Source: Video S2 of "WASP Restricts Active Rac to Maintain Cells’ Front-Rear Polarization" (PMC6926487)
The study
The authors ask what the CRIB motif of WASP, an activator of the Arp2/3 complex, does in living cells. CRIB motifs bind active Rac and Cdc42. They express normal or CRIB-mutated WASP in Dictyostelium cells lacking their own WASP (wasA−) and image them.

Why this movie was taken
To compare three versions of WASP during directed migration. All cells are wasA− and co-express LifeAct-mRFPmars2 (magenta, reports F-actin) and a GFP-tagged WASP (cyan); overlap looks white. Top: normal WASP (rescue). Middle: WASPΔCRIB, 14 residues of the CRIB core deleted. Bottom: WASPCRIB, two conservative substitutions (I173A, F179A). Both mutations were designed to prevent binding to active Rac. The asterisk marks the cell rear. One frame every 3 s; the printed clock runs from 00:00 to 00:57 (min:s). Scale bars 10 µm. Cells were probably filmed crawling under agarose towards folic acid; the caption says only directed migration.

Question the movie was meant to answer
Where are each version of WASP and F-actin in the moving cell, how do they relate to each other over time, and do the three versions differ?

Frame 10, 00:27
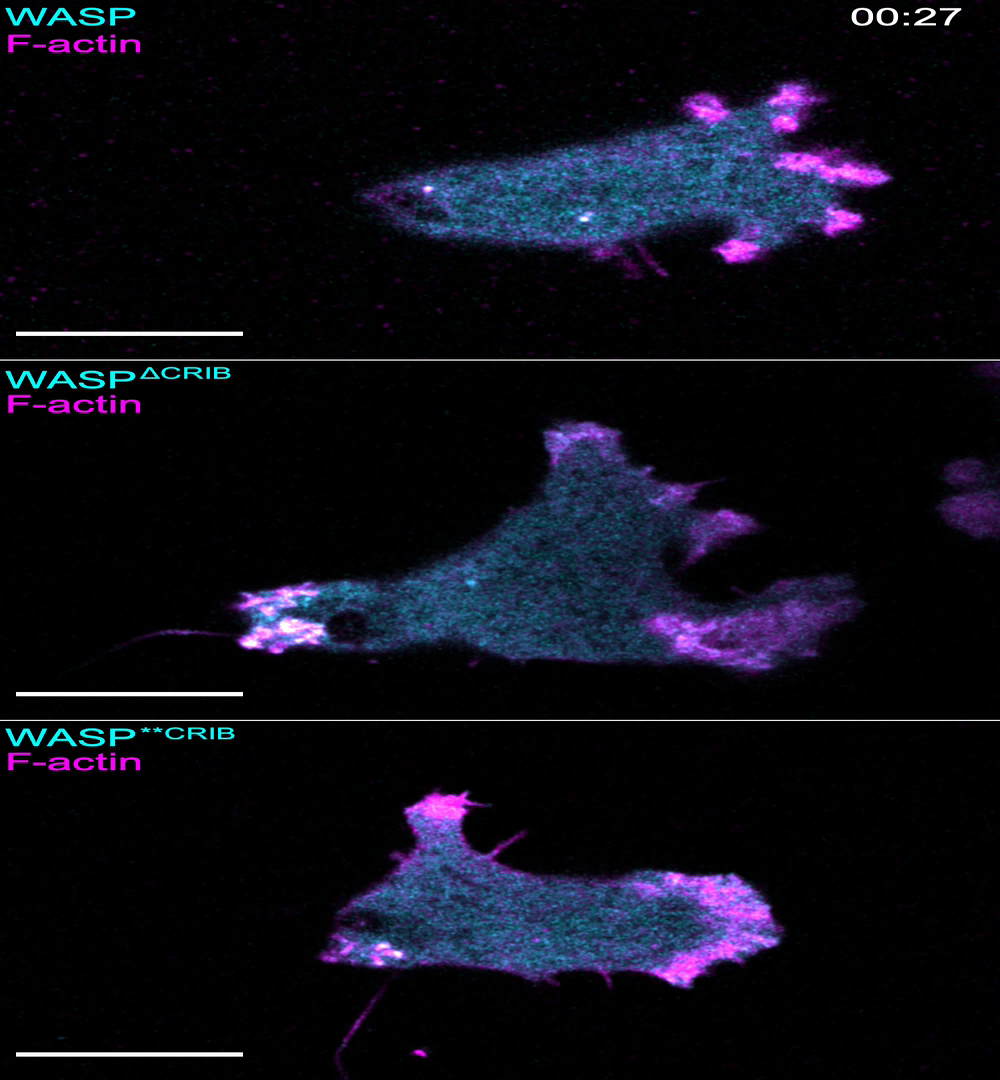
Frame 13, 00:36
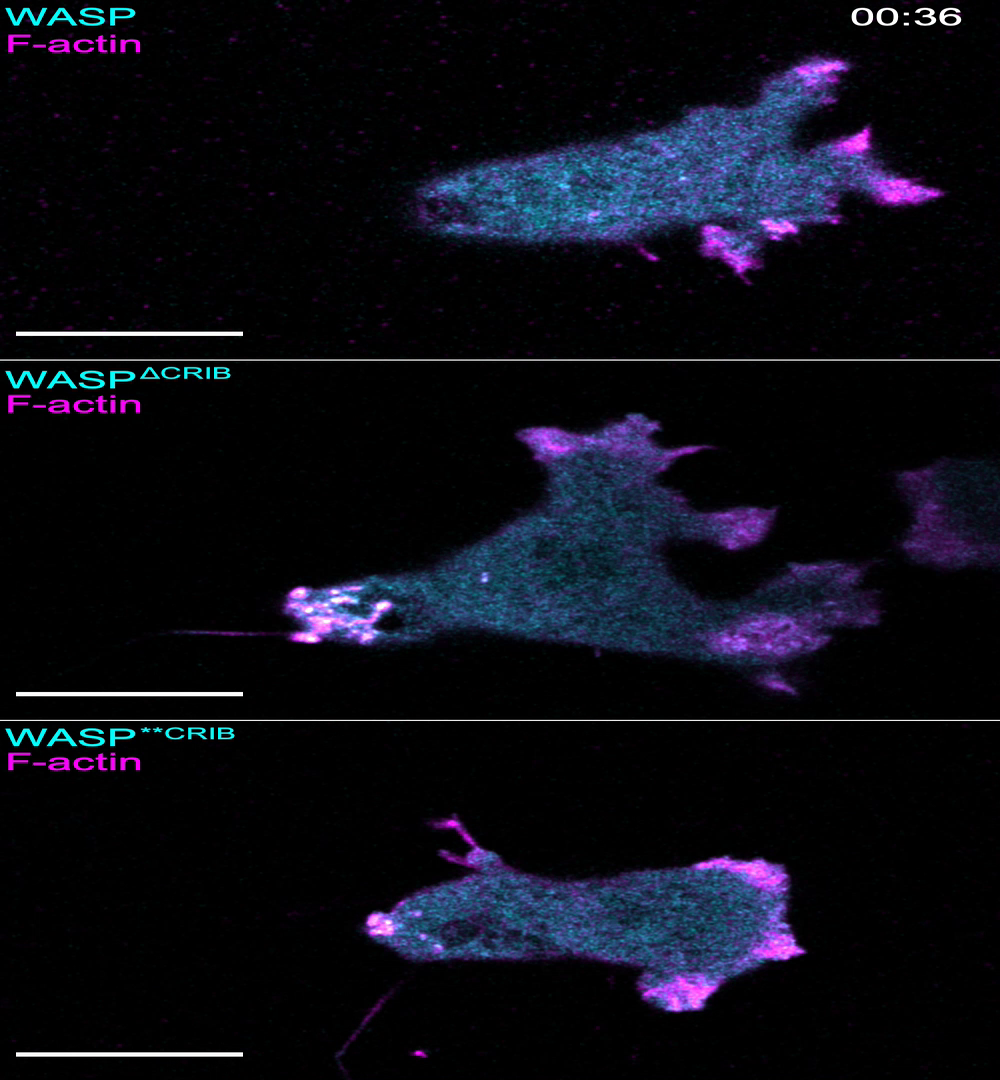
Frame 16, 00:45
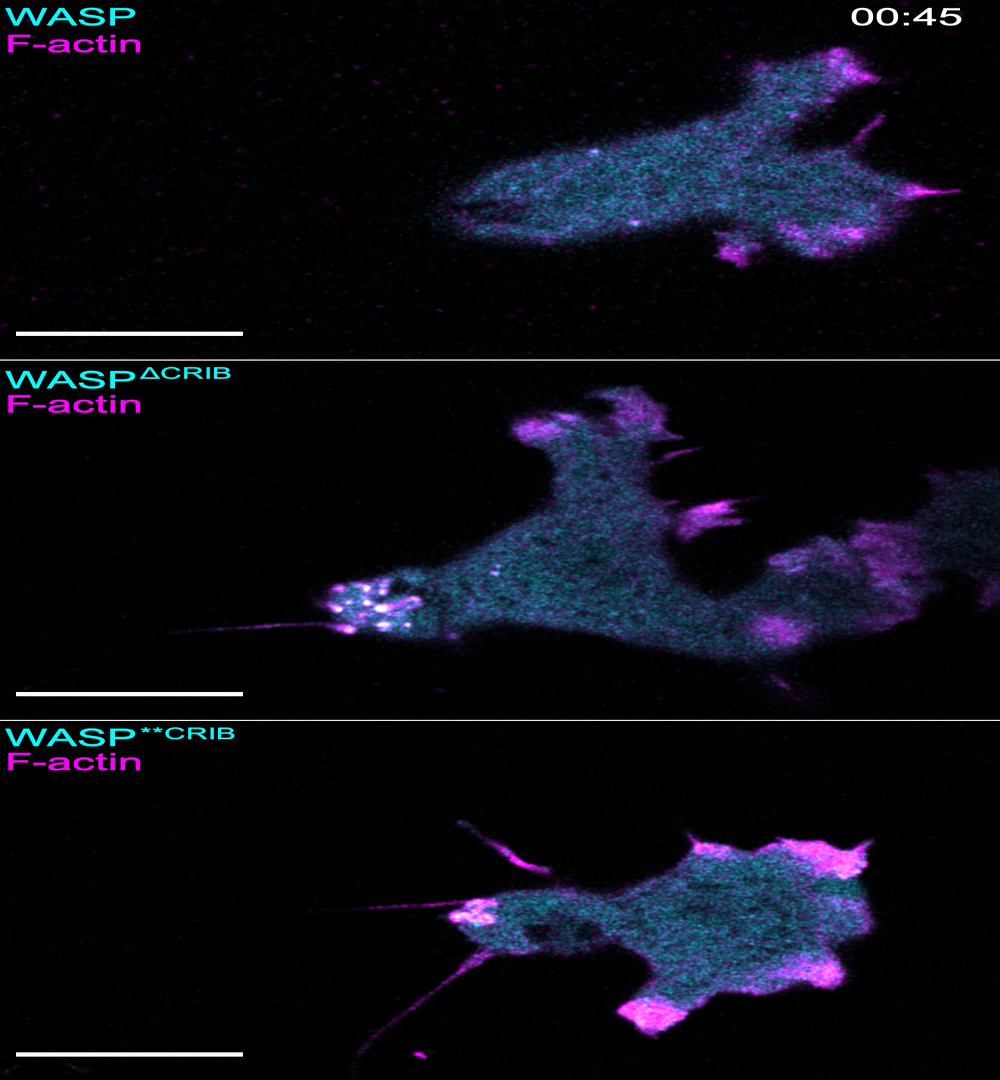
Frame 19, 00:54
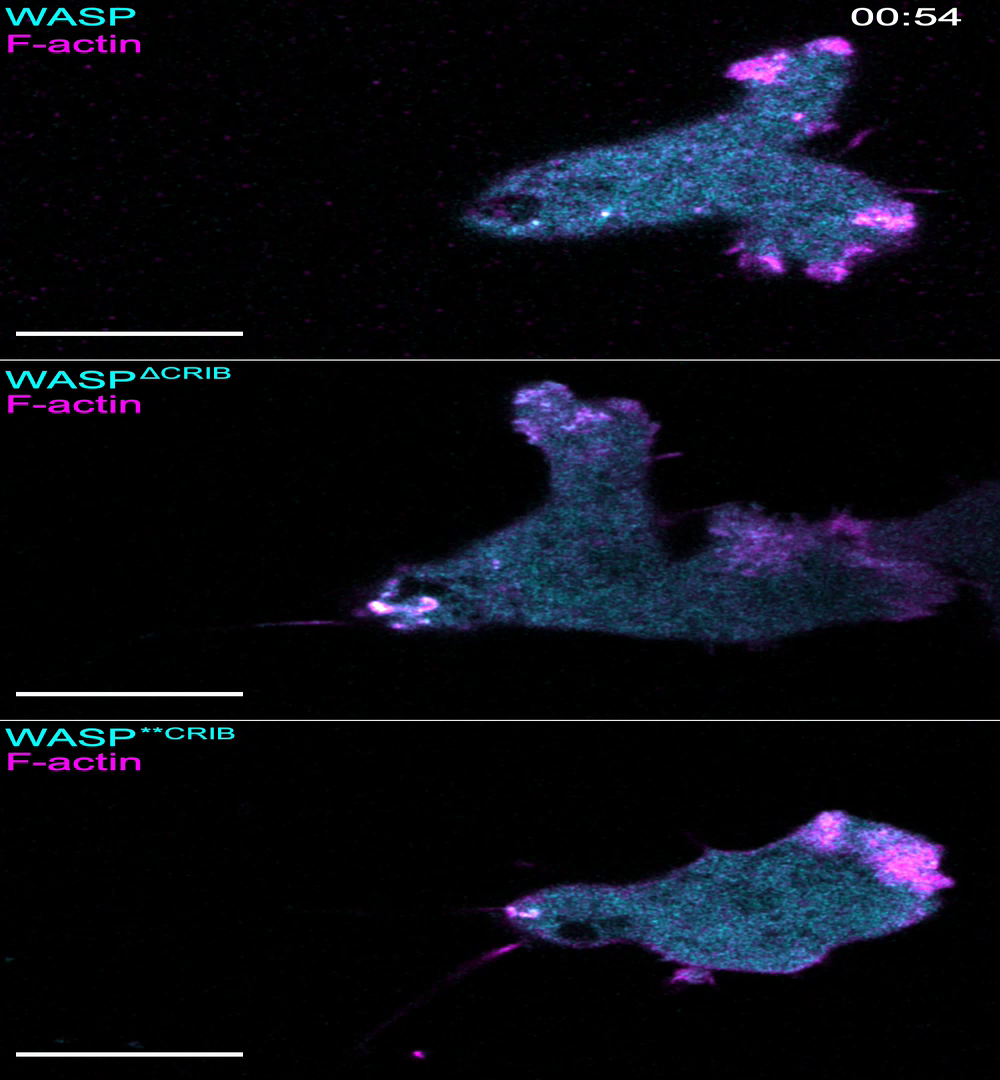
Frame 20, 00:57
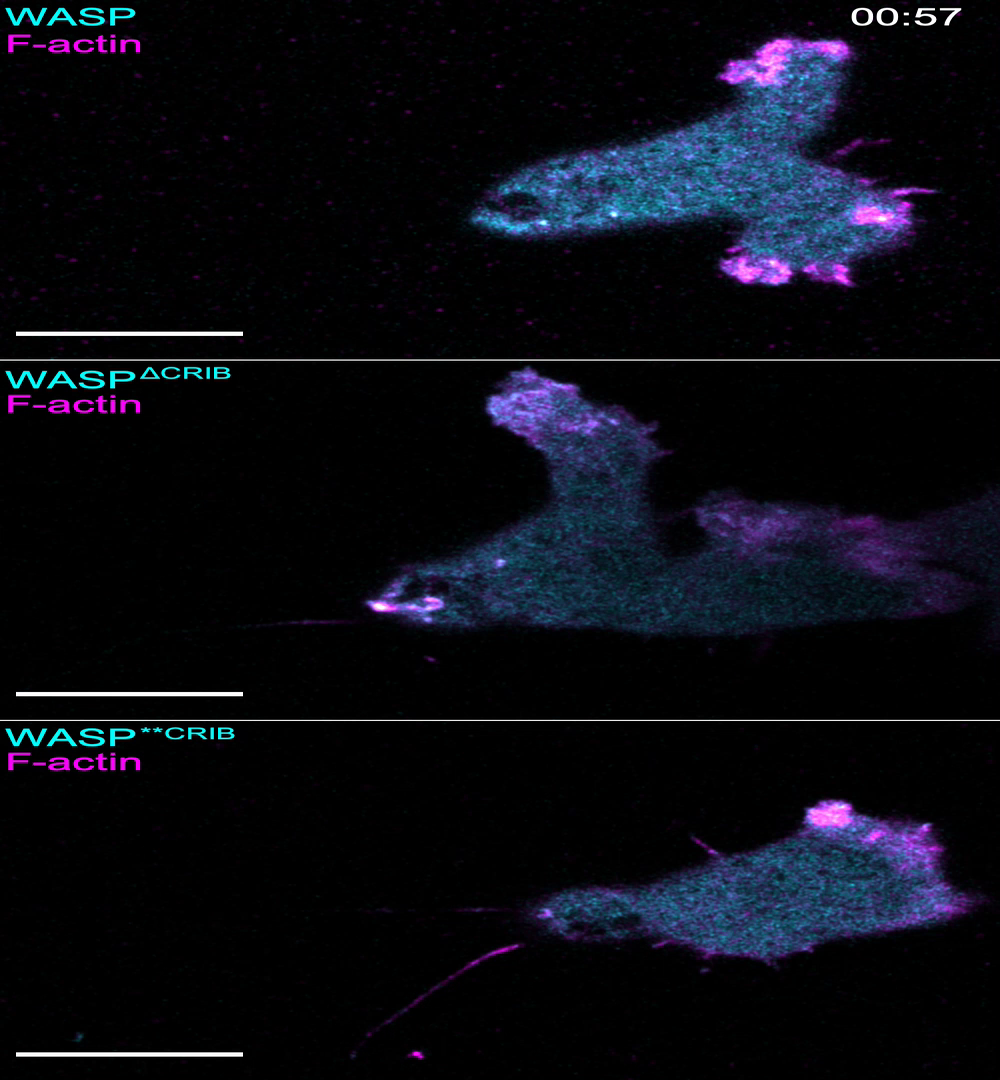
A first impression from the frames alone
WASPΔCRIB appears at a protrusion tip as its tail load falls. Seen: the tail assembly holds steady to about 00:42 and then shrinks, while the side protrusion, without distinct WASP puncta for the first 48 s, gains a WASP-actin cluster at 00:51 and scattered puncta by 00:57. Inference: tail structures may sequester a limited pool of WASP or its partners (for example WIP-type proteins or Arp2/3), so that release at the rear permits assembly at the front. Two independent events, or a change of focal plane, could give the same timing.

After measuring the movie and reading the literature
Mutant WASP clusters once at a front protrusion
In one crawling amoeba, an actin-promoting protein that cannot bind the switch Rac clusters once in a side arm while its usual clump at the rear shrinks, but the measurements do not support the idea that the rear supplied the front.

Dictyostelium WASP normally makes brief actin puncta at clathrin pits, while SCAR/WAVE drives the front. The Rac-blind WASPΔCRIB collects in the tail, as the paper reports. Does tail loss free it to assemble in a protrusion? The needed test, opposition of tail and tip, came out against this.

The front event is real but single: one strong cluster in the one LifeAct-labelled ΔCRIB cell. At 00:51 local GFP rises from 110 to 169 and LifeAct from 131 to 211 in one frame, and the signal persists while the left lobe becomes WASP-rich. Normalised WASP/actin there is 0.39-0.45, against 0.26-0.30 in the protrusion's earlier ruffles and 0.36-0.43 in the tail. The last frame exaggerates the rise because the whole cell dims by about a quarter, which suggests a focus change; a fixed threshold still shows it.

The tail was not steady. It lost about 40% of its WASP excess in the first 12 s with no tip signal, wavered, then fell again from 00:45. Tail and tip are only weakly and non-significantly negative across frames (-0.31, p=0.18), and their frame-to-frame changes do not oppose. From 00:42 to 00:54 the tip gained about a tenth of the tail's loss, and cytoplasmic WASP fell. Two cells in mmc4 show no trade-off. Figure 4H shows a bright spot behind the front with a loaded tail. A limiting unlabelled partner remains untested.

What precedes the cluster is local: two ruffle arms curve over a gap that fills as the cluster appears. I first read this as recruitment to a closing cup, and checked it by counting. Among filled concavities in this cell, 9 of 26 gained strong WASP, but 8 of those are in the tail; in four other cells it was 0 of 37. The detector is crude, yet closure alone is clearly not sufficient. I therefore keep only the narrower claim of local recruitment without Rac binding (about 40%), with cup closure one possibility. It fits WASP at cup edges and phagocytic cups, and CRIB-independent recruitment to clathrin pits. A rear-like switch explains the broad lobe and tail-like composition, but the tip was still advancing. Focus change remains possible.

The nearest paper is the source itself: puncta, Rac independence and rear clustering are known. What is left is one exception at a protrusion. Z-stacks with clathrin, PIP3 and membrane markers in many ΔCRIB cells would decide.

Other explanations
1. Tail releases a limited WASP/partner pool. Test: tail and tip should oppose. For: the late tail loss precedes the cluster by two to three frames; Spearman is weakly negative (-0.31, p=0.18). Against: frame-to-frame changes +0.28, p=0.26; a 75k early tail loss gave no tip signal; with a fixed threshold the tail lost about 85k from 00:42 to 00:54 while the tip gained about 8k; cytoplasm fell 63 to 57; mmc4 gives -0.24 (p=0.14) and +0.45 (p=0.004). Figure 4H shows a bright WASPΔCRIB-actin spot behind the front with a loaded tail. An unlabelled partner is untested. About 8%.
2. Focus or z change. For: whole-cell dimming at frame 20, mild at 19. Against: at 17 to 18 body changes x0.98 and neck x0.93 in GFP while the cluster appears, and WASP/actin shifts. About 20% as main cause of the cluster, more for frame 20. Needs z-stacks.
3. The protrusion takes on a rear-like state. For: tail-like composition across the lobe, which fits its breadth better than a single closure. Against: its tip was still advancing (top y 26 to 3); no retraction seen before the film ends. About 22%.
4. Display or codec artefact: three frames, both channels, background unchanged. About 2%.
Other: about 8%.

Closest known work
Nearest: PMC6926487 (source, opened): CRIB-independent WASP puncta with actin and Arp2/3 at clathrin pits, mostly at the rear. Left as new: a single cluster in a side protrusion.
PMC5154761 (opened, passages): WASP weakly rings PIP3 patches in macropinocytic cups; normal WASP, no CRIB mutant.
PMC5800805 (opened, passages): WASP in central and rear puncta when SCAR is present, at pseudopods without SCAR, and at phagocytic cups; no tail-front trade-off.
PMC8719638 (opened, passages): neutrophil WASP at inward membrane deformations in the front half; ventral puncta depend on Cdc42; other organism.
PMC7614961 (opened; search for WASP found nothing): cup closure.

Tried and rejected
Tail-tip opposition: not significant here, absent in mmc4. Fluorescence budget: tip gains about a tenth of the tail's loss; cytoplasm does not rise. Cleft closure as a sufficient cause: rejected by the count, 1 strong case among the 18 filled concavities in this cell other than the 8 WASP-rich tail ones, and 0 of 37 in four other cells; the detector is crude and includes non-cups. First segmentation diluted the tip with a dim rim and was replaced by a check. Frame-20 rise at relative threshold discounted (whole-cell dimming). Saturation slight (tail at most 1.8% of pixels), so early tail load may be underestimated. The mask merges with a neighbour from about frame 15, so whole-cell totals were not used. Searches for pool competition and cup closure gave no direct precedent.

